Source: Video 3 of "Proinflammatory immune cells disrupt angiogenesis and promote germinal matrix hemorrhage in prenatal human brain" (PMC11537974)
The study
The authors examine how macrophages/microglia and other immune cells relate to young blood vessels in prenatal human and mouse brain, especially in the ganglionic eminences (the human germinal matrix), a region prone to bleeding in preterm infants.

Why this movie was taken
It is part of the basic description of these cells in an untreated mouse embryo. The embryo is Cx3cr1+/GFP, embryonic day 12.5, still attached to its placenta in warm, oxygenated artificial cerebrospinal fluid. The developing skull and cortex were removed to expose the lateral ganglionic eminence, filmed by two-photon microscopy. Green: GFP in Cx3cr1-expressing macrophages/microglia. Red: 70 kD Texas Red dextran injected through the placenta to label the inside of blood vessels. Single panel; the printed clock runs from 00:00 to 27:17 (read as min:s). Scale bar 10 µm. The file has no descriptive caption; whether it shows one plane or a projection is not stated.

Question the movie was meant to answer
Where are the green cells relative to the blood vessels, and what, if anything, do they do over time?

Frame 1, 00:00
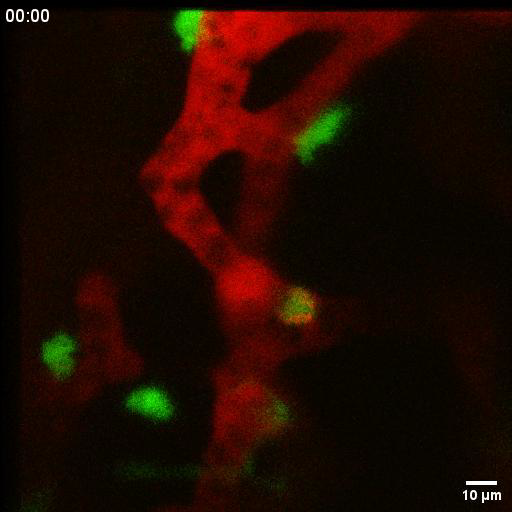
In the embryonic lateral ganglionic eminence, young vessels are still remodelling into a network among dividing progenitors, while macrophages and microglia, derived at this age largely from yolk-sac precursors, colonise the tissue. In the embryonic hindbrain such cells contact endothelial tips and help vessels join (PMC10213237). This movie asks where they sit in an unperturbed embryo and whether they stay, crawl or change contact.

The plexus is dextran-filled and immature: irregular channels, roughly 9–17 µm across, branch and rejoin around small islands of tissue. Dark spots inside the lumen are probably blood cells excluding the dextran, mostly large, nucleated primitive erythrocytes at this age (PMC3904103). The surrounding tissue stays dark, so there is no gross leak.

Most Cx3cr1-GFP cell bodies lie against or within a few micrometres of a vessel. They are compact, without the branched arbors of mature microglia, although a few thin processes are visible, including a faint long one crossing toward the lower vessel. One cell is stretched alongside a vessel branch; the uppermost is cut off by the edge of the field. A bright rounded cell occupies the avascular gap between the main vessel and a smaller left-hand segment. Another, at the main vessel's flank, carries both GFP and dextran signal: it may have taken up tracer, overlap the vessel in depth, or lie within the lumen. A single frame cannot show motility.

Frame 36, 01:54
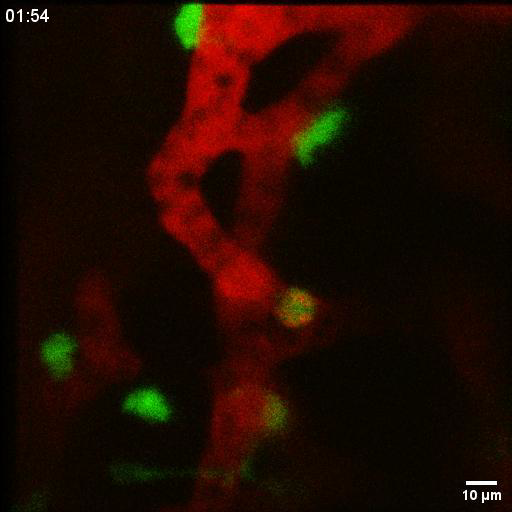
Blood cells slosh through the loop's right limb while the macrophages and microglia hold their positions. Dextran-excluding bands travel up this limb, away from the lower trunk, for about 35 s, slip back a few micrometres by 00:55, then drift upward again and speed up from about 01:45. The left arm's shadows advance only about 3 µm in the same direction over the whole interval. Flow is therefore slow, uneven between the two paths and briefly reversing, as might happen where driving pressure is low.

The clearly visible somata stay within roughly a micrometre, and the stretched cell keeps its contact with the vessel branch, so this looks like a lasting association, although two minutes is short for amoeboid crawling. The uppermost cell holds a short, faint spur over the lumen, and the dimmer cell on the lower flank has a thin arm arching over the trunk, so quiet cell bodies still carry fine processes.

The cell carrying both GFP and dextran also stays put, with a patchy mixture of the two signals. Free transport in the bloodstream is unlikely; tracer uptake, depth overlap or attachment inside the lumen remain possible. The vessel's pointed elbow blunts by about 2 µm, which could be lumen reshaping or slight focal drift.

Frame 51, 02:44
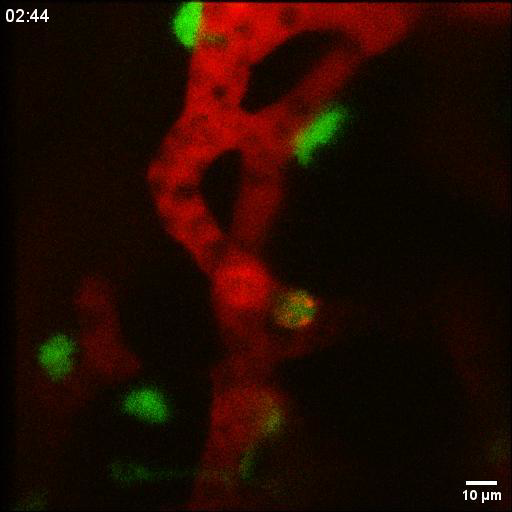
Blood flow reverses across the plexus while the macrophages and microglia stay put. Until about 02:20 the right limb's dextran-excluding bands climb away from the lower trunk; they then turn back toward it. In the left arm the whole pattern of shadows slides about 5–6 µm the same way by 02:44. Both arms changing direction together points to a shift in pressure across the network rather than independent wandering of blood cells. One shadow, probably a primitive erythrocyte, appears where the right limb branches off at about 02:28 and is gone by 02:37, as expected for a passing cell.

The stretched cell keeps its vessel contact, and the other bright somata barely move. The uppermost cell's faint spur brightens and now reaches roughly 6 µm over the vessel. It may be probing the vessel surface; because it brightens during this burst of flow, movement of the wall into focus could also explain it. The GFP/dextran cell stays anchored while its patches rearrange, which fits tracer-filled vesicles but does not exclude overlap. The dim cell on the lower flank narrows to a crescent, through shape change or defocus, and keeps its thin arm over the trunk.

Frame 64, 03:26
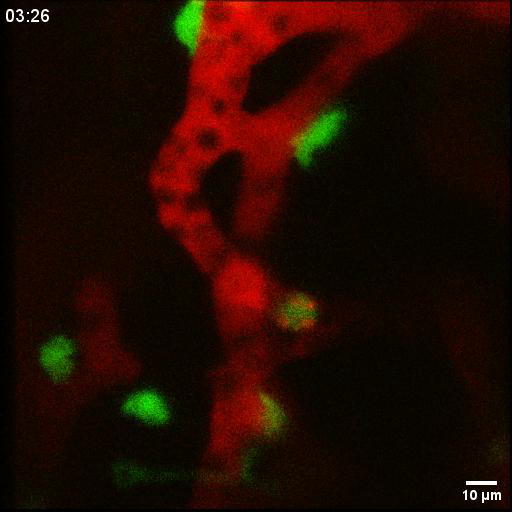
The reversed flow is running down. In the loop's right limb, dextran-excluding bands still travel toward the lower trunk, but near the end they slow almost to rest. In the wide channel above the loop, one shadow, probably an erythrocyte, advances about 3 µm toward the loop in 42 s, the same trunkward direction, and another sharpens below it and stays. Blood thus moves the same way by both paths but much further in the right limb, so flow through this immature plexus is uneven.

The macrophages and microglia keep their places, and the stretched cell its vessel contact. The uppermost cell's bright spur fades over about 13 s but does not disappear: a faint trace remains over the lumen, which fits a persistent fine process moving in and out of focus. The cell's lower end also begins to taper along the wall. At the upper edge of the field a second GFP-positive body or process starts to show over the vessel.

A faint cell lower down keeps a roughly 30 µm extension toward the vessel. The lower-flank cell dims, then brightens in place, which favours changing focus over migration, while its thin arm over the trunk becomes shorter.

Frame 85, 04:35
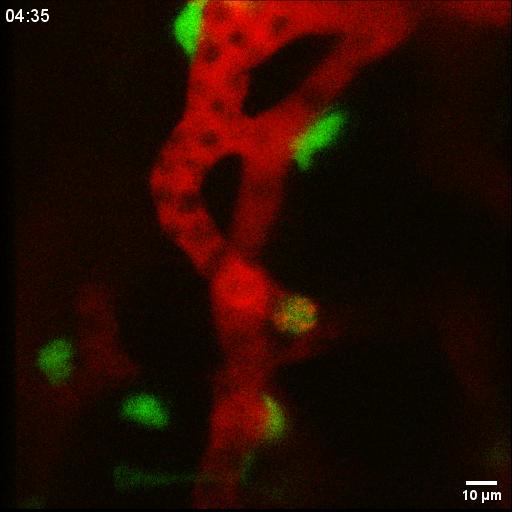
Blood flow pauses throughout the imaged plexus. From about 03:35, dextran-excluding shadows hold their positions in the wide channel, the left arm and the right limb alike, where bands had been moving moments before. The right limb's frame-to-frame change falls to less than a third of its earlier level. Because all paths stop together, a drop in driving pressure explains this better than adhesion or trapping of individual blood cells. The shadows slid together before stopping, so they are probably blood cells, some cut off-centre since they measure only about 5 µm. Below the loop, the trunk becomes more evenly dextran-filled.

The GFP/dextran macrophage now shows dextran as discrete patches, about three times brighter than the dim lumen beside it. That strengthens tracer uptake into endocytic compartments over depth overlap, without settling whether the cell lies inside or outside the vessel.

The uppermost macrophage lengthens its tapered tip along the wall by a further 1–2 µm while its body stays in place. The lower-flank cell remains a crescent moulded to the vessel and its thin arm over the trunk is largely lost from view, through withdrawal or focus. The other macrophages and microglia stay within about 1 µm, and the stretched cell keeps its contact.

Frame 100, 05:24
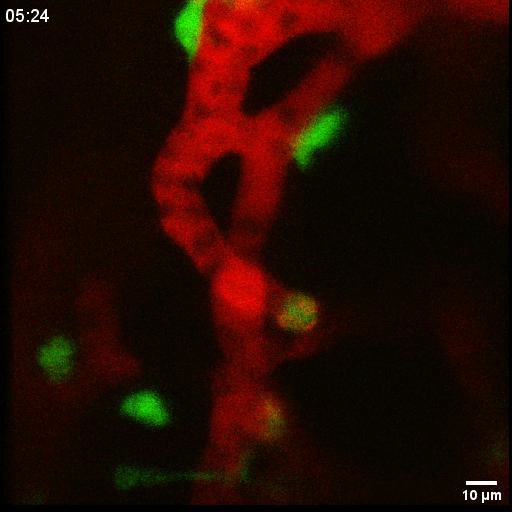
Blood flow restarts, now directed away from the lower trunk. From about 04:52 the resting bands in the loop's right limb climb toward the branch at roughly 1 µm/s. The left arm and wide channel follow more slowly: their shadows shift together about 4–6 µm up the channel, mostly in the last fifteen seconds, while the vessel walls barely move. The whole column of crowded, probably primitive, erythrocytes is therefore mobile and was only waiting during the pause. The direction is opposite to that of the previous spell, so the movement is to-and-fro rather than steady through-flow, and the right limb carries it faster.

The macrophages and microglia stay at their posts, and the stretched cell keeps its vessel contact. The uppermost cell's spur over the lumen reappears at about 05:05–05:20, as flow resumes, and fades again. Its return suggests a fine process that persists near the focal plane; wall movement with the renewed flow may help reveal it. The GFP/dextran cell's patches rearrange, consistent with moving endocytic compartments. The lower-flank cell dims and brightens repeatedly, while the thin extension below it becomes clearer without lengthening measurably; both fit small focal shifts better than migration or process growth.

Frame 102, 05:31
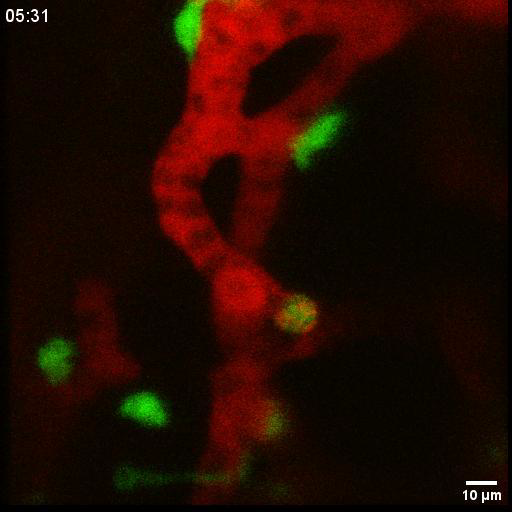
The plexus shows little new biology in these seven seconds, because the imaged depth steps abruptly between 05:24 and 05:27. The loop's right limb and the branch above it dim and the trunk dims, while the small left-hand vessel brightens. These opposite changes within about three seconds fit one change in depth better than erythrocytes refilling the right limb, so its dimming is not evidence of renewed crowding. Crosswise bands in that limb still change from moment to moment, as expected if cells continue to pass.

The left arm keeps its brightness, and its shadows move less than a micrometre farther away from the trunk, so the upward shift there has slowed for the moment. Blood continues to pass faster by the right path than by the left. Where the arms rejoin, a faint dark centre appears in the bright junction, perhaps a blood cell or simply a different level of the lumen.

The macrophages and microglia hold their positions, and the stretched cell remains against its vessel; seven seconds is too short to add much about motility.

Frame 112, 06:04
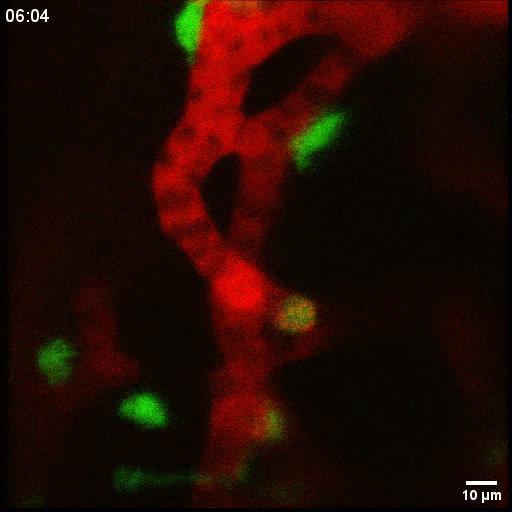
Blood cells move up both arms of the loop, away from the lower trunk, so the two paths differ in pace and not in direction. The left arm's dextran-excluding shadows creep at first, then from about 05:37 slide together by roughly 12 µm, peaking near 0.6 µm/s, and slow again by 06:01. The long-lived shadow on the inner wall goes with them, and new shadows occupy the previously smooth lumen above the loop. This rules against an adherent cell at that curve: crowded erythrocytes pause there and move on as a file. In the right limb, bands pass faster, too quickly at the peak to follow each one, but they resolve into upward-moving shadows as the flow slows.

Where the arms rejoin, the dark centre disappears by 05:47 and dextran-rich plasma fills the junction, as if a paused cell left, although a focal change could contribute.

The macrophages and microglia remain in place through this traffic, and the stretched cell keeps its vessel contact. The GFP/dextran cell stays anchored too, making free transport in the blood still less likely.

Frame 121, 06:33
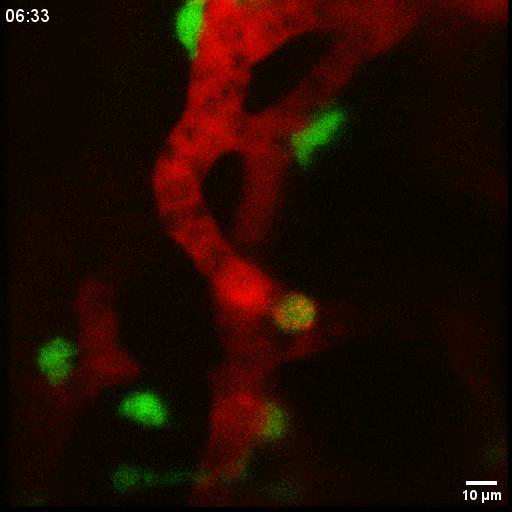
Blood flow is dying down while the imaged depth steps at the end. In the right limb and its branch, dextran-excluding shadows still climb away from the lower trunk, but at only about 0.3–0.5 µm/s and slowing; the left arm's shadows gain no more than about 3 µm. The few remaining bands therefore reflect slower traffic that can now be resolved.

At about 06:33 the loop's right limb dims, looks narrower and joins the trunk less clearly, while the small left-hand vessel brightens, its neighbouring macrophage sharpens and the lower-flank cell fills out from a crescent into a rounder profile. One small, sudden change in depth explains these opposite trends better than simultaneous constriction, perfusion and cell spreading. The plexus itself shows no convincing remodelling here.

The GFP/dextran macrophage remains anchored and now shows dextran patches around its rim and interior, consistent with endocytic compartments. The other somata hold position, and the stretched cell stays at its vessel.

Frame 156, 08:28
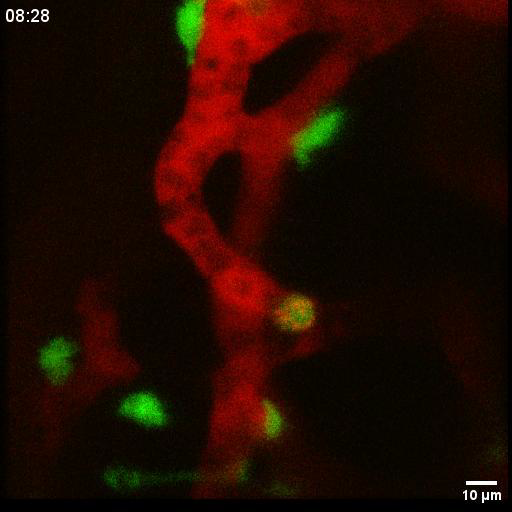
Blood flow comes almost to a standstill across the imaged plexus. In the left arm, several dextran-excluding profiles keep nearly the same positions from about 06:53; some resolve as rings roughly 8–10 µm across, plausible for crowded primitive erythrocytes. The right limb is slowing too: individual shadows can be followed up it and into the branch, away from the lower trunk, at about 0.3–0.5 µm/s initially and less than a tenth of a micrometre per second for most by the end. Its smoother appearance therefore reflects few, slow cells and not rapid flow. Where the arms rejoin, a dark-centred profile appears by about 07:32 and remains, probably another paused cell. All paths slowing together points to failing driving pressure, upstream or in the embryo as a whole, though neither is visible here.

The right limb's upstream branch brightens again and the lower-flank cell returns to a crescent, so the depth shift seen at 06:33 is partly reversing.

From about 07:00 the uppermost macrophage gradually extends a tapered tip about 2 µm along the vessel wall, perhaps local probing, though focus could contribute. The faint cell near the bottom shows more GFP at its far end. The other somata, including the GFP/dextran cell, stay put, and the stretched cell keeps its vessel contact.

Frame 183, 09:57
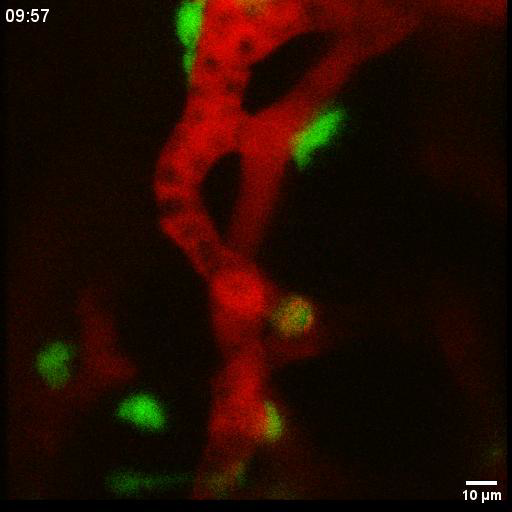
The uppermost macrophage is now visibly extending along the vessel. The tapered tip noted at 08:28 lengthens down the outer wall by about 4 µm in 90 s, roughly 2.5 µm/min, then thickens into a small lobe joined to the soma by a narrower neck. The soma barely moves, so this is a protrusion rather than migration. The adjacent vessel wall stays in register and growth is progressive, so local actin-driven extension is more likely than a focal shift, although depth drift could still be exposing part of it. It might be surveying the vessel wall or starting to crawl.

Blood cells remain nearly still. In the left arm their shadows keep the same order, while a dark gap across the arm sharpens; in the right limb one faint shadow creeps upward and slows to a halt. The dark centre at the rejoining point fades gradually in place, which suits a change in depth or cell tilt better than a cell departing.

The GFP/dextran macrophage stays anchored while its dextran patches rearrange; its roughly 1 µm displacement is shared by nearby cells, so it is probably tissue drift. The stretched cell keeps its vessel contact.

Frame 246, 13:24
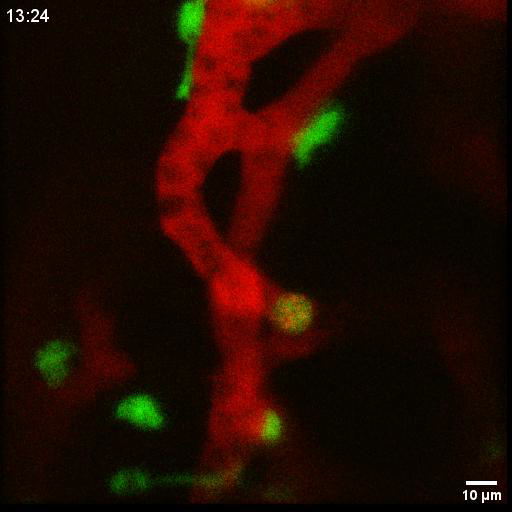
The uppermost macrophage is sending a long process down the vessel's outer wall. The protrusion advances by roughly 5–6 µm, fastest in the first half minute and more slowly later, and now reaches about 16 µm beyond the soma's lower edge. Its short lobe is remodelled into a thin stalk ending in a small bulb that leans slightly outward. The soma's lower edge draws back by about 1–1.5 µm, perhaps feeding cytoplasm into the process, while the adjacent wall stays in register. That sequence supports active extension over a depth shift. The average of about 1.6 µm/min is close to the 1.6–2.6 µm/min reported for damage-directed microglial processes in adult cortex (PMC6513965). The bulb may be probing the wall or forming an adhesion; translocation of the cell body has not followed.

Blood cells in the loop's left arm remain stalled. In the right limb, a dark patch, probably one or more erythrocytes, leaves the rejoining point at about 10:10, climbs some 30 µm at roughly 0.4 µm/s and parks near the branch by 11:20, a brief release in an otherwise still plexus.

The faint cell near the bottom becomes brightest at its far end. The GFP/dextran cell stays anchored with puncta spread throughout it, further favouring uptake. The stretched cell keeps its vessel contact.

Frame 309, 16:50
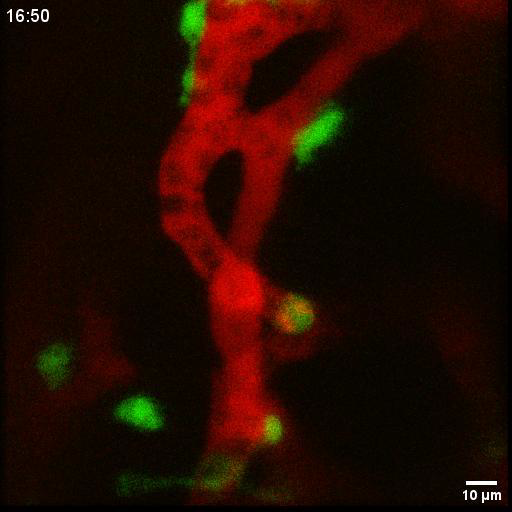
The elongated macrophage near the bottom of the field shifts GFP from its far end to the end at the vessel, mostly within about a minute (13:50–14:45). The far end loses about half its signal while the vessel end gains about half and swells into a body roughly 10 µm across, with the thin bridge persisting. Neighbouring somata change little, so a whole-field focal shift explains this poorly. Cytoplasm, perhaps with the nucleus, may be flowing along the process: migrating cells elsewhere can anchor a leading process, then squeeze their contents through it. A second cell entering focus is still possible.

The uppermost macrophage's process has nearly stopped lengthening, gaining at most 2 µm. Instead its tip explores sideways: between about 15:05 and 16:05 a short hook turns outward into the tissue and is then withdrawn, while a faint side branch reaches over the adjacent lumen edge. The end becomes a thick mid-swelling with a fine tip.

The GFP/dextran cell stays anchored as its scattered puncta gather into larger patches, consistent with endosome clustering or fusion. Blood cells in the left arm remain stalled; those parked near the top of the right limb hold until about 16:20, then begin to creep into the branch. The stretched cell keeps its contact.

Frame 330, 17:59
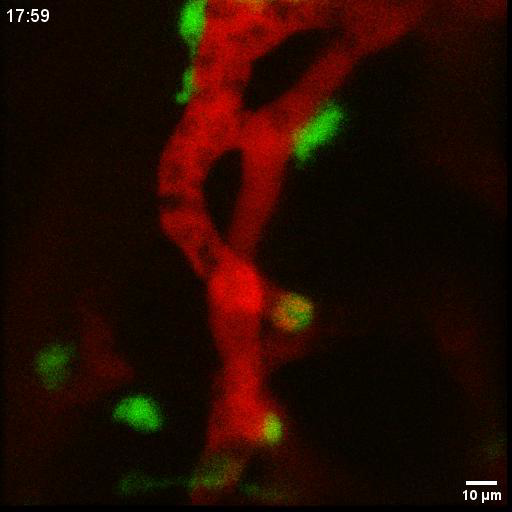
The uppermost macrophage again turns the end of its process instead of lengthening it. From about 17:25 a short hook extends roughly 2–3 µm outward, away from the vessel and into the surrounding tissue, as one did around 15:30, while the stalk thins and the soma stays put. The lumen-side branch fades as the hook grows. Repeated, reversible turning at the same place fits exploratory probing better than a stable anchor for crawling.

The macrophage near the bottom does not complete a cell-body transfer: its vessel-end body becomes slightly dimmer and less rounded, while some GFP remains at the far end of the bridge. Exchange within one extended cell, or overlapping cells at a shifting depth, remains possible.

One shadow at the foot of the right limb's upstream branch, probably an erythrocyte, speeds up and clears along the branch between about 17:30 and 17:45, while a second follows more slowly. Blood cells in the left arm remain stalled, so the little movement left is on the right-hand path and still directed away from the lower trunk.

The GFP/dextran cell stays anchored, but its large patches break up into smaller scattered ones, so the earlier grouping was probably transient clustering rather than lasting endosome fusion. The stretched cell keeps its vessel contact.

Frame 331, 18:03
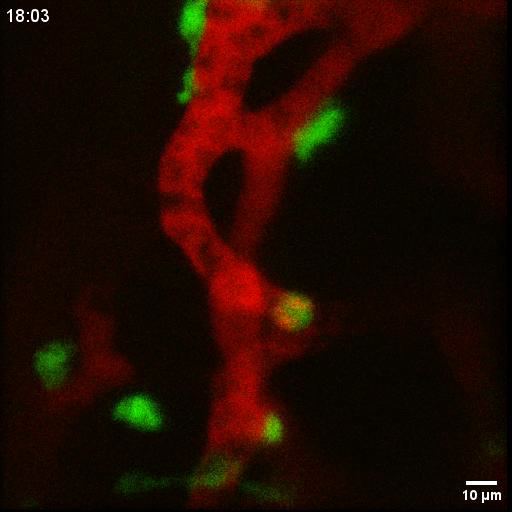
The plexus and its macrophages probably did nothing new in these four seconds; the imaged depth has stepped again. The small left-hand vessel fills in with dextran and its neighbouring macrophage sharpens a little, while the loop's right limb dims and its lower end looks narrower. This is the same opposite pairing as at 06:33, and it is too fast and too coordinated for vessels to open and constrict.

The shift tests the GFP redistribution in the macrophage near the bottom. The small left-hand vessel returns to about its 13:24 brightness, as if the depth were similar, yet the far end stays at about half its former GFP and the vessel end remains bright; neither changes by more than about a tenth across the step. Focus alone therefore explains the redistribution poorly, which supports real movement of cytoplasm toward the vessel. Only a faint strand on the far side of the vessel brightens clearly, so one long cell, or two overlapping cells, may cross the vessel partly out of focus.

The uppermost macrophage's hook looks slightly less flared, within what this shift could produce, so it is not evidence of retraction. The left arm's blood cells remain stalled, the GFP/dextran cell stays anchored, and the stretched cell keeps its vessel contact.

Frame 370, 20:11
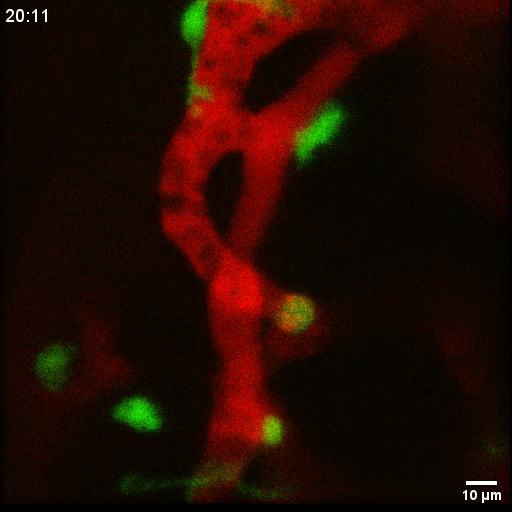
The uppermost macrophage switches the end of its process from the surrounding tissue back to the vessel. By 18:22 a fine side branch again reaches over the dextran-filled lumen while the outward hook is still present. From about 18:55 the hook folds back against the wall and lengthens down it, so that by 19:40 the process has its greatest reach, about 20 µm beyond the soma. By 20:11 the branch over the vessel extends about 5 µm from the stalk, with a separate GFP spot just below it at the wall. The soma stays put and the stalk thins, so the cell is probably redistributing cytoplasm and actin from one trial protrusion to another. GFP over dextran could mean the branch lies above, below or pressed into the wall; it does not show entry into the lumen.

A second GFP-positive body, cut by the upper edge of the field, spreads farther over the vessel, so another macrophage probably has moving processes here.

The loop's right limb brightens and the small left-hand vessel dims, so the depth shift is reversing and may help reveal the branch, though the staggered sequence favours real remodelling. Blood cells in the left arm remain stalled, whereas one shadow moves out along the right limb's upstream branch from 18:13 and clears. The GFP/dextran cell stays anchored, and the stretched cell keeps its vessel contact.

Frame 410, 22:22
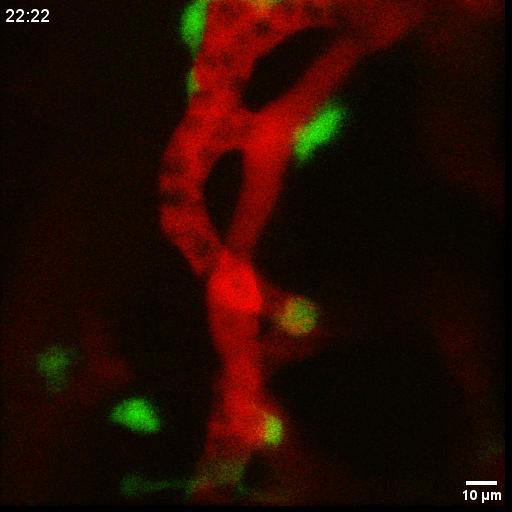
The uppermost macrophage withdraws the vessel-side probe it made by 20:11. The branch over the lumen shrinks over about two minutes, the GFP spot below it at the wall disappears, and the end becomes a smooth lobe against the wall. The process's reach falls by roughly 5 µm, and its stalk thins until it is barely visible, while the soma stays put. Actin-based protrusions have probably been dismantled, with the lobe still joined by a fine thread. This extends the exploratory cycle: the contact was temporary, and no crawling followed. Defocus may exaggerate the thinning, since the far-side strand near the bottom also fades.

Blood cells in the left arm remain stalled. The dark gap persists, with a second shadow sharper above it; both lie within about 1–2 µm of drift.

The GFP/dextran cell stays beside the vessel as its dextran patches redistribute and become less prominent, which could reflect vesicle movement or changing depth rather than tracer loss. The stretched cell keeps its vessel contact.

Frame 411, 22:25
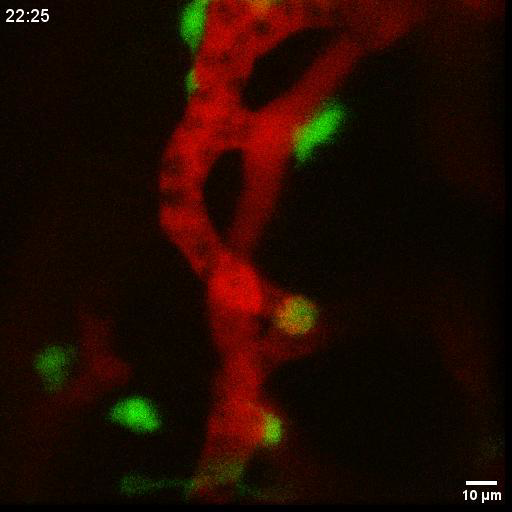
The plexus and its macrophages probably did nothing new in these three seconds, because the imaged depth has slipped again. The small left-hand vessel fills in with dextran and its neighbouring macrophage sharpens slightly, while the lower end of the loop's right limb dims and narrows. This is the pairing seen at 06:33 and 18:03, and it is too quick and coordinated for one vessel to open as another constricts.

The shift serves as a check on the uppermost macrophage. Its vessel-side probe does not reappear and its lobe stays small against the wall, so the withdrawal described at 22:22 was probably real, although the stalk could still lie outside this plane. The strand on the far side of the vessel near the bottom does not change with the step, so its earlier fading cannot simply be put down to this depth change. The GFP/dextran cell's patches look slightly brighter, which favours changing depth over tracer loss.

The left arm's blood cells remain stalled, with the dark gap in place, and the stretched cell keeps its vessel contact.

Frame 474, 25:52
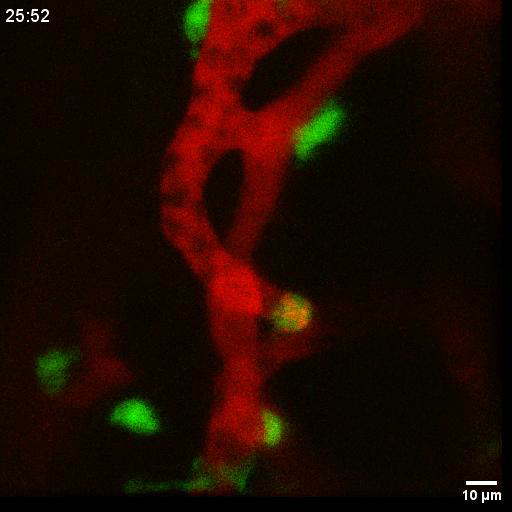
The uppermost macrophage now withdraws nearly all of the process it had run along the vessel. Its wall-hugging lobe travels back toward the soma, shrinking as it goes, and covers about 10–11 µm in 3.5 min, leaving only a small spot just below the cell body. This steady return, at about 3 µm/min and somewhat faster than the earlier extension, points to cytoskeleton-driven retraction; a focal shift would more likely fade the lobe in place. The soma has not followed the process down the vessel, so the whole excursion was a reversible survey of the wall rather than the start of crawling. The second GFP-positive body at the upper edge of the field also leaves view by about 24:00.

The macrophage near the bottom becomes more branched where it meets the vessel, with short prongs at its edges, while its far end thins. Cytoplasm may be shifting vesselward, though changing focus or overlapping cells could contribute.

The GFP/dextran cell stays anchored as dextran patches merge in its interior and brighten, which argues against tracer loss. Blood cells in the left arm remain stalled; in the right limb one faint shadow climbs away from the lower trunk at about 25:05–25:30 and stops near the branch. The stretched cell keeps its vessel contact.

